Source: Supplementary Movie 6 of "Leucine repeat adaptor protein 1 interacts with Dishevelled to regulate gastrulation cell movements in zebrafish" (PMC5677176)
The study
The authors ask what the adaptor protein Lurap1 does in convergence and extension, the gastrulation movements that narrow and lengthen the embryo. They make lurap1 mutants by TALEN editing and compare cell movements in living wild-type, mutant and mRNA-injected embryos.

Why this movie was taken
It belongs to a test of whether adding Lurap1 back changes cell movements in the mutant, and is to be compared with a movie of uninjected mutant notochord cells. The embryo is a maternal-zygotic lurap1 mutant given Lurap1; for the paper's add-back experiments, lurap1 mRNA (100 pg) was injected at the 1-cell stage. Single panel, differential interference contrast, no fluorescent marker, filmed from about 90% epiboly. Anterior should be at the top, as in the companion movies. Coloured dots mark 20 tracked notochord cells, and lines trace their paths; the colours only tell cells apart. The methods give one image every 15 or 30 s for 15 or 30 min, without saying which applies here. No clock or scale bar is printed.

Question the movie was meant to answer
How do notochord cells move, in direction, path and distance, in a lurap1 mutant embryo supplied with Lurap1?

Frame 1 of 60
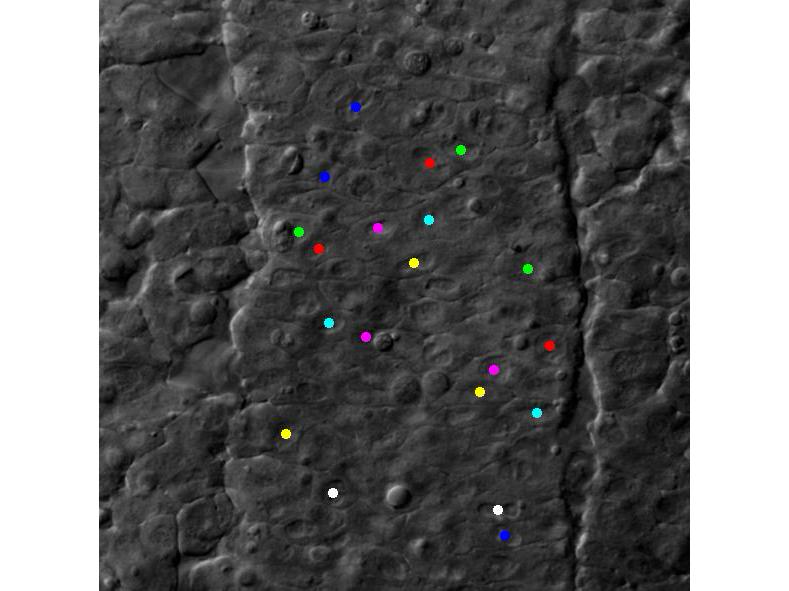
The notochord precursors occupy the dorsal midline as a broad axial sheet, flanked on both sides by paraxial mesoderm. In normal zebrafish embryos, these precursors elongate across the axis, pull on their neighbours through polarized protrusions and cell-cell adhesions, and wedge between one another toward the midline. The tissue thereby narrows and extends along the head-tail axis. Planar cell polarity signalling orients this behaviour, and actomyosin supplies the force. In cultured cells, Lurap1 links the kinase MRCK to myosin 18A and promotes actomyosin flow, so its loss could plausibly affect motility or polarity here. This mutant has had Lurap1 supplied, and the 20 tracked cells will show how directly and how far its cells move.

At the start, the axial tissue has already separated from its neighbours: sharp borders run along both flanks, one as a deep, nearly straight cleft and the other more scalloped. Many axial cells have outlines and oval nuclei stretched across the axis, whereas the paraxial cells look bulkier and more polygonal. The cells are therefore at least partly aligned for mediolateral intercalation, while the sheet is still many cells wide. The tracks have no length yet, and one frame without the mutant for comparison cannot show rescue.

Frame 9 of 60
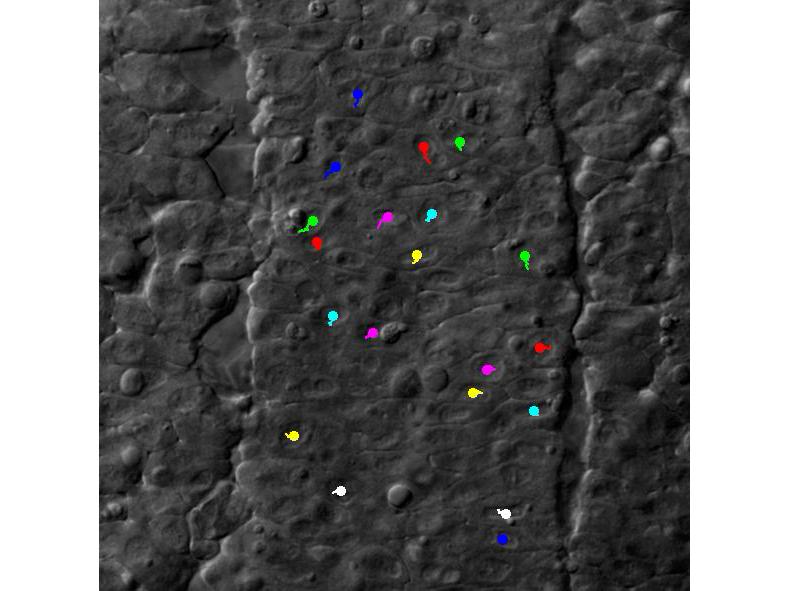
The axial mesoderm is beginning to converge and extend. Tracked cells near either flank mostly move toward the midline. Those in the anterior half also advance headward, whereas posterior cells stay nearly level or slip slightly tailward. This divergence along the axis argues against simple drift of the embryo, as does a rounded body in the posterior sheet that stays nearly in place. The scalloped border shifts inward while the straight one holds roughly steady, so the sheet has narrowed slightly.

Neighbours are not merely carried together: near the scalloped flank, one tracked cell moves medially and closes more than half of the sideways gap to a neighbour that goes almost straight headward, though it has not yet drawn level. This suggests local rearrangement, probably through polarized protrusions and actomyosin-driven pulling, which DIC cannot resolve. Most paths are short and fairly direct, but one posterior cell moves away from the midline. Cells supplied with Lurap1 can therefore move directionally; whether Lurap1 improves this needs the uninjected mutant.

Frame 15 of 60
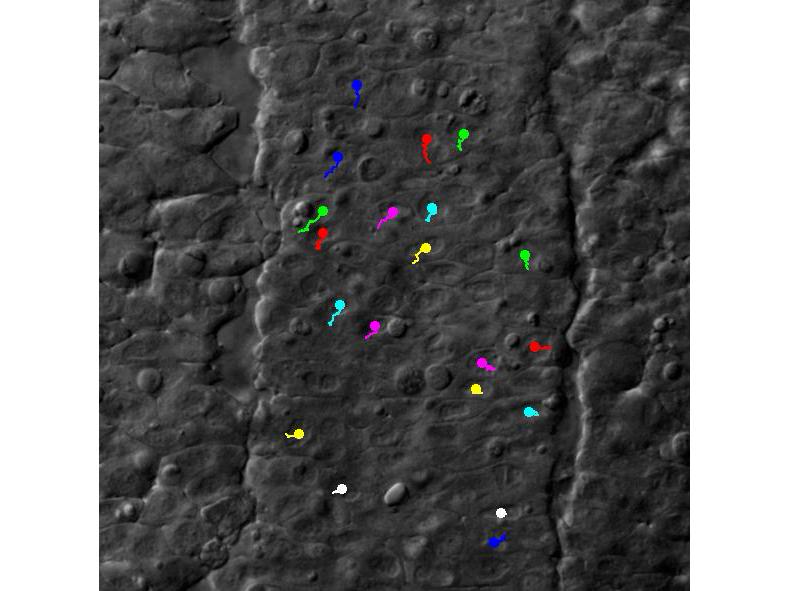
The axial mesoderm continues to converge and extend: anterior tracked cells keep advancing headward while the most posterior ones move mainly sideways, so the foremost and rearmost tracked cells are about 3% farther apart. Flank cells are still moving inward, most clearly near the scalloped border, where paths run obliquely inward and headward.

Progress differs from cell to cell. One cell near the straight border nearly stalls after its earlier headward run, and another further back makes no net sideways progress. The posterior cell that had moved away from the midline has turned back, so its outward excursion was temporary rather than a lasting loss of direction. Such pauses and reversals fit cells that repeatedly make and release contacts while keeping an overall medial bias, though DIC does not show this directly.

The paraxial mesoderm beside the scalloped border also converges, mostly faster than that border, and smooth gaps between the two tissues narrow. Where a gap is still open, the paraxial cells are probably not pushing the axial tissue directly, but elsewhere they abut it and could be.

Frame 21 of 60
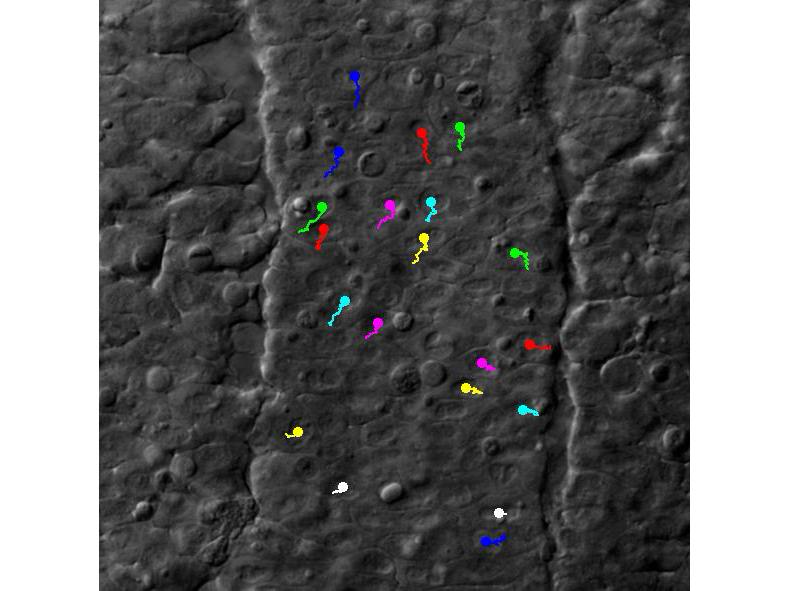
The axial mesoderm is still converging and extending, but medial movement of the tracked cells is now stronger from the straight-border flank. There, the cell that had stalled after its headward run turns almost at right angles toward the midline. The posterior cell that earlier strayed outward has only just come back to its starting distance from the midline, while its closest neighbour runs steadily medially and is now well ahead of it. This unequal progress supports intercalation by individual cells rather than transport of the flank as a block.

Near the scalloped border, several tracked cells now move mainly headward, though that border still shifts inward. Both borders approach each other, so whole-embryo drift cannot explain the narrowing. Anterior cells again outpace posterior ones headward, lengthening the tracked region by roughly 2%.

In the paraxial mesoderm beside the straight cleft, one large cell takes on a smooth, round outline, possibly entering mitosis, though a focus change could contribute and no division is visible.

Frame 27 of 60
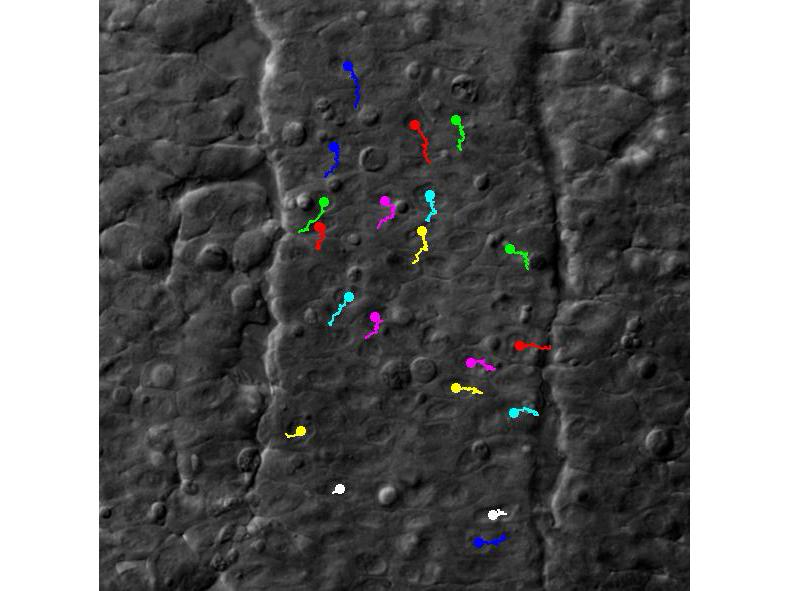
The axial mesoderm keeps converging and extending, with the fastest medial movement now in its posterior half beside the straight border. Four tracked cells there move inward at similar rates along nearly transverse paths, roughly keeping pace with the border. Over this interval they behave more like a cohesive group than the unequal movers noted earlier, as adhesion between them could allow.

They are not simply drifting: the opposite border and two tracked cells near it move the other way, while the anterior cells advance headward and the rearmost do not. The tracked region lengthens by another 2–3% as cells from the two flanks approach each other, consistent with continued intercalation. Near the scalloped border, one cell moves medially while its close neighbour slips back outward, so contacts still rearrange locally.

The rounded paraxial cell soon loses its smooth outline, with no clear daughters, so mitosis remains unsupported and a focus change is at least as likely.

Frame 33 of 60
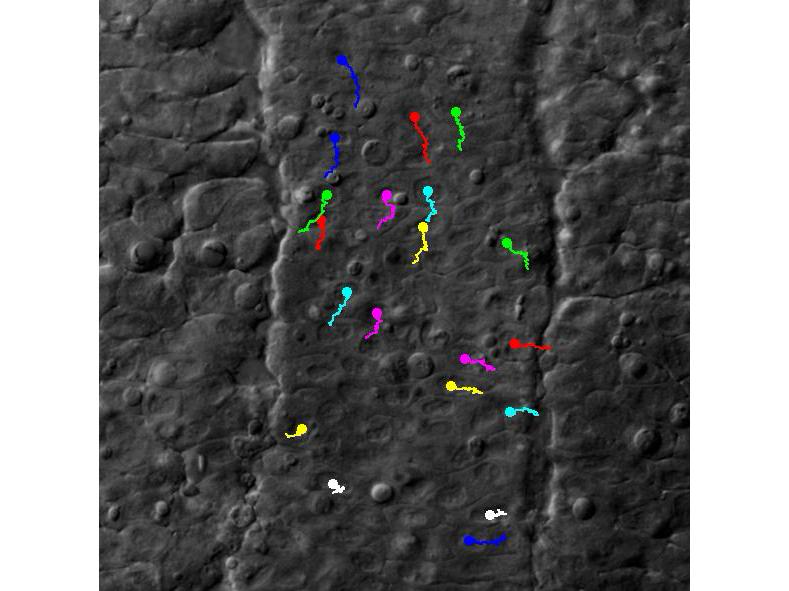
The axial mesoderm keeps extending, with a clear headward gradient: most anterior tracked cells advance steadily, while the rearmost hardly move along the axis, adding about 1% to the tracked length. The two borders still approach each other, so the tissue also keeps narrowing. In the frame, posterior cells beside the straight border move medially along nearly transverse paths, whereas cells near the scalloped border move mostly headward with only slight inward gains.

Much of that difference between flanks is shared movement. One posterior cell on the scalloped-border side moves away from the midline, starting about midway through the interval, and the rounded body beside it, nearly stationary early on, shifts the same way by a similar amount. This cell was therefore probably carried, at least partly, by local tissue movement or slight embryo drift rather than losing its own polarity. Of the straight-side cells, only the rearmost clearly moves farther medially than the body, so the medial runs of the others are not firm gains here. Drift cannot explain the headward gradient or the narrowing. Lurap1-supplied cells thus keep moving directionally, with local exceptions.

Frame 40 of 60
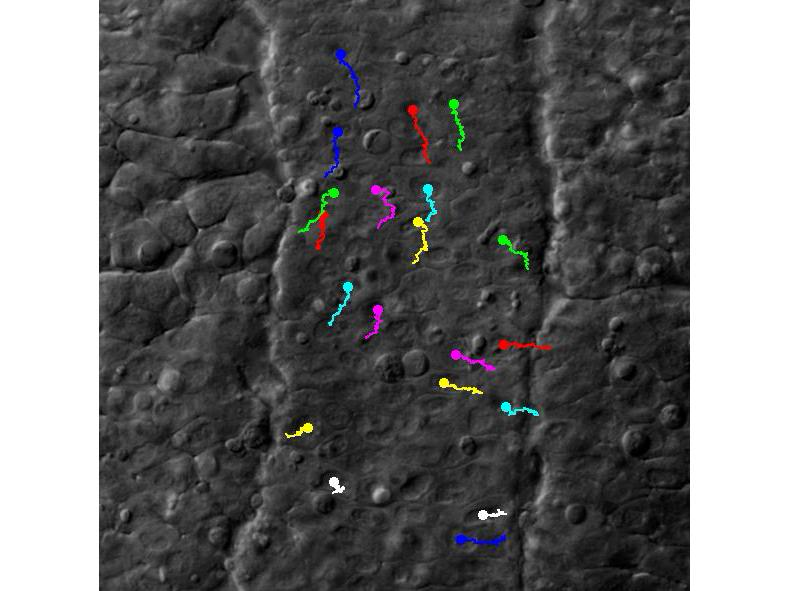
The axial mesoderm is converging from both flanks again. Tracked cells beside the straight border make sustained, nearly transverse medial runs in the posterior half, while one posterior cell near the scalloped border also advances medially. The rounded posterior body stays nearly level sideways, so drift cannot account for this inward movement. The neighbouring cell that had slipped outward now almost stops, which fits the earlier reading that it was passively carried.

Extension continues modestly: foremost cells advance headward, the rearmost barely do, and the tracked region lengthens by about 1%.

Near the midline, two neighbouring anterior cells shift toward the scalloped flank as a flank cell moves medially toward them, so cells are closing up from opposite sides. The final outward jump of one lasts a single frame and is probably tracking error.

In the paraxial mesoderm beside the straight border, a line of cell contacts now runs transversely from the notochord border outward, with a partial counterpart on the other side at nearly the same level. It could be an early somite boundary, but no marker shows this and focus also changes. Lurap1-supplied axial cells keep a strong medial and headward bias without all following straight paths.

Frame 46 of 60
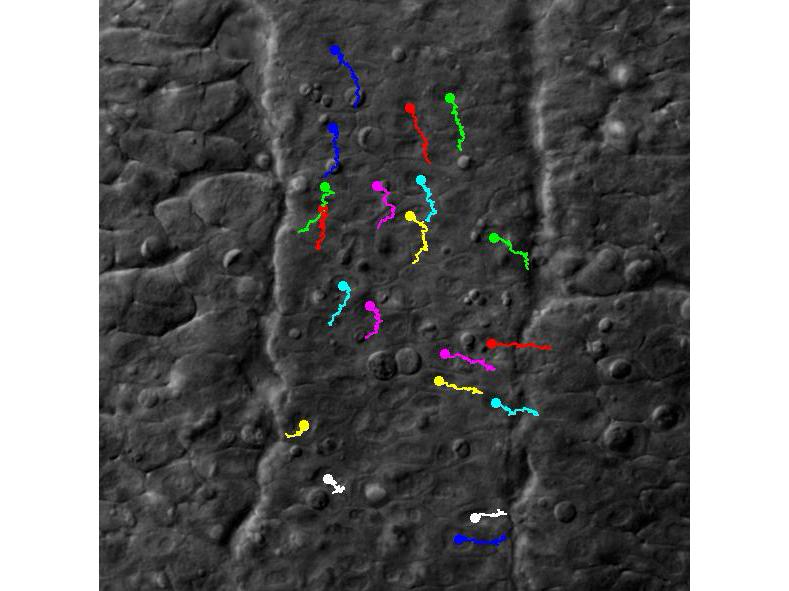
The axial mesoderm keeps converging, but its tracked cells now also share a shift toward the scalloped flank. The rounded posterior body moves the same way, so much of this is probably drift or collective tissue movement. True narrowing remains: the straight border moves inward while the scalloped one barely moves, and several posterior cells beside the straight border advance faster medially than the body does. Others lag, including the rearmost cell, so the earlier cohesive movement is loosening.

Near the scalloped border, the cell that had moved medially beyond its neighbour slips back outward by about as much as the shared shift, while that neighbour hardly moves sideways. Its lead is nearly lost, so this positional gain is reversible relative to the neighbour, though the slip need not be active. Near the midline, anterior cells move headward and draw slightly closer together. Extension continues by about 1%, as anterior cells advance headward and the rearmost do not. Medial bias thus persists despite local reversals, but rescue still cannot be judged without the mutant.

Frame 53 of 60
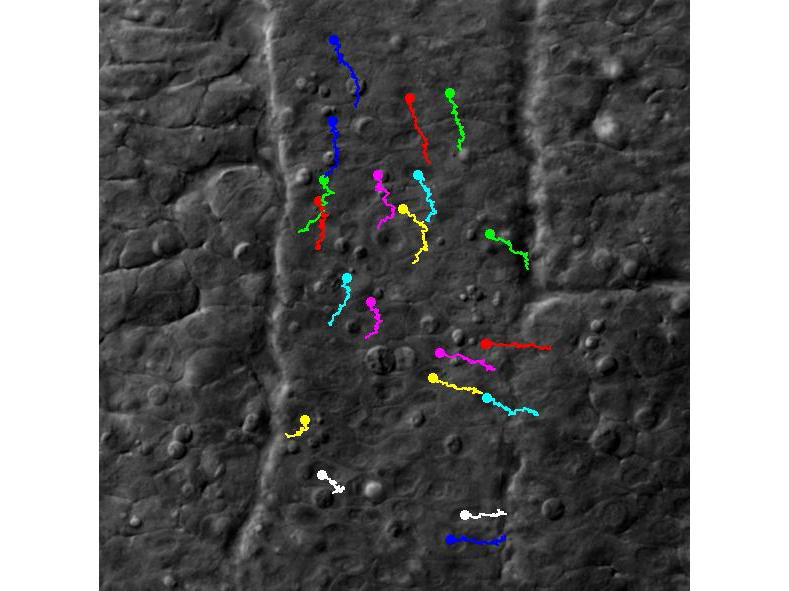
The axial mesoderm is still converging and extending, and convergence is again clearest in its posterior half. Tracked cells beside the straight border all move medially, and the rearmost pair, one of which had lagged, now keep up or lead. The rounded posterior body shifts only slightly sideways, so most of these runs are real gains rather than drift. One cell further forward on the scalloped side also moves medially. Foremost cells advance headward while the rearmost barely do, lengthening the tracked region by about 1.5%.

Near the midline, one anterior cell goes almost straight headward while another, behind it, moves obliquely headward and toward it, so the two come closer.

The posterior scalloped-side cell moves outward by a little more than the body beside it, so passive carrying cannot account for all of its movement here. It may be pulled by local contacts or be imperfectly polarized.

Beside the straight border, the transverse line across the paraxial mesoderm has deepened into a clear furrow meeting the notochord border, which strengthens the possibility that a somite boundary is forming. Lurap1 supply accompanies strong but not uniform medial bias; whether it improves on the mutant remains open.

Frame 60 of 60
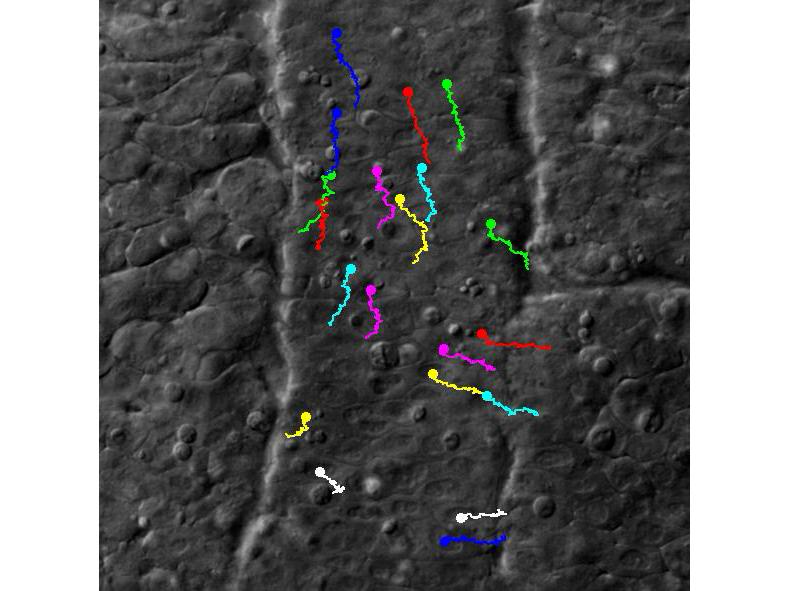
The axial mesoderm keeps converging and extending, with convergence now shared differently between the flanks. Several cells near the scalloped border move medially, including the one that had slipped back and now regains its position past its neighbour. Beside the straight border, the rear pair and one cell further forward still move inward, but the cells between them nearly stall and one slips outward. This shows uneven, probably contact-dependent progress within a persistent medial bias. Mid-region cells advance headward at least as fast as the foremost, while the rear pair slips slightly tailward. Stretching is therefore now concentrated between the middle and rear of the tissue, adding about 2%.

Across the movie, the tracked region lengthens by roughly 18%, and several cells from opposite flanks end about 30% closer, consistent with sustained intercalation. The posterior scalloped-side cell is an exception: it ends about as far from the midline between the borders as it began, so it has not converged while the scalloped border moved in toward it. Lurap1-supplied cells can thus move directionally, but rescue requires comparison with uninjected mutants, and mechanisms such as MRCK-driven actomyosin remain untested here.

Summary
The notochord precursors narrow and lengthen the axial tissue through convergence and extension. In normal embryos, cells elongate across the axis, attach to neighbours and wedge between them. This movie shows the cell paths and tissue shape, but not the forces.

Frames 1–60 span about 15 or 30 min, depending on the imaging interval. By frame 15, anterior cells advance headward while posterior cells move mainly sideways, and this gradient persists. From about frame 21, posterior cells beside the straight border make long medial runs, first rather together (frame 27) and later unevenly, partly carried by a shared sideways shift (frames 33 and 46). By frame 60, the tracked region is about 18% longer and the tissue roughly 20–30% narrower between its borders. One posterior scalloped-side cell does not converge: it keeps its distance from the midline while its border moves in. Beside the straight border, a transverse furrow develops across the paraxial mesoderm.

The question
Notochord cells supplied with Lurap1 move in an organized way. Anterior cells travel mainly headward, posterior cells beside the straight border mainly toward the midline, and many in between combine both. Most paths are fairly direct with small wobbles; some turn or briefly reverse. Net distances differ about threefold, with anterior cells travelling farthest, but without a scale bar they cannot be converted to micrometres. Drift contributes sideways, so image paths are not pure cell migration.

The movie answers its descriptive question clearly for relative movement (frames 1, 33 and 60) but only partly for absolute distance. Beside the companion movies, its paths are more direct (median net-to-path ratio about 0.88) than in the uninjected mutant (0.72) and similar to wild type (0.84). Stretch along the axis is about 18%, as in the mutant (18%) and less than in wild type (27%). Straighter movement therefore fits rescue, but these are single embryos, with fields and cells that may not match, so rescue is not proven.

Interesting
1. The two flanks may converge more equally than their paths suggest. Posterior straight-border cells travel much farther medially, yet relative to the rounded posterior body the difference largely disappears. I am moderately confident, because one body is a weak reference. Re-tracking relative to both borders or many nuclei would test this.

2. One scalloped-side cell starts lateral to its neighbour, draws level by frame 15, leads medially by frame 40, nearly loses that lead by frame 46 and ends slightly medial. It is ahead throughout. Positional gains may therefore be reversible before contacts stabilize. The initial catch-up is clear, but the final lead is under half a cell, so my confidence in the reordering is moderate and its mechanism is a guess. Membrane and myosin reporters, with labelled cadherin, could show whether contact remodelling precedes each step.

3. The paraxial mesoderm changes too. Smooth gaps beside the scalloped border in frames 1 and 15 are largely gone by frame 33, and a transverse line beside the straight border, continuous by about frame 33, is a furrow by frame 53, with a partial counterpart opposite. It may be an early somite boundary, which would be early for a wild-type embryo filmed from 90% epiboly; uninjected mutants reach given epiboly stages about 1 h late (PMC8699034), so this embryo could be older than its epiboly stage suggests. My confidence is low to moderate, since focus changes too. Somite markers and confocal stacks with membrane and laminin labels would test both.

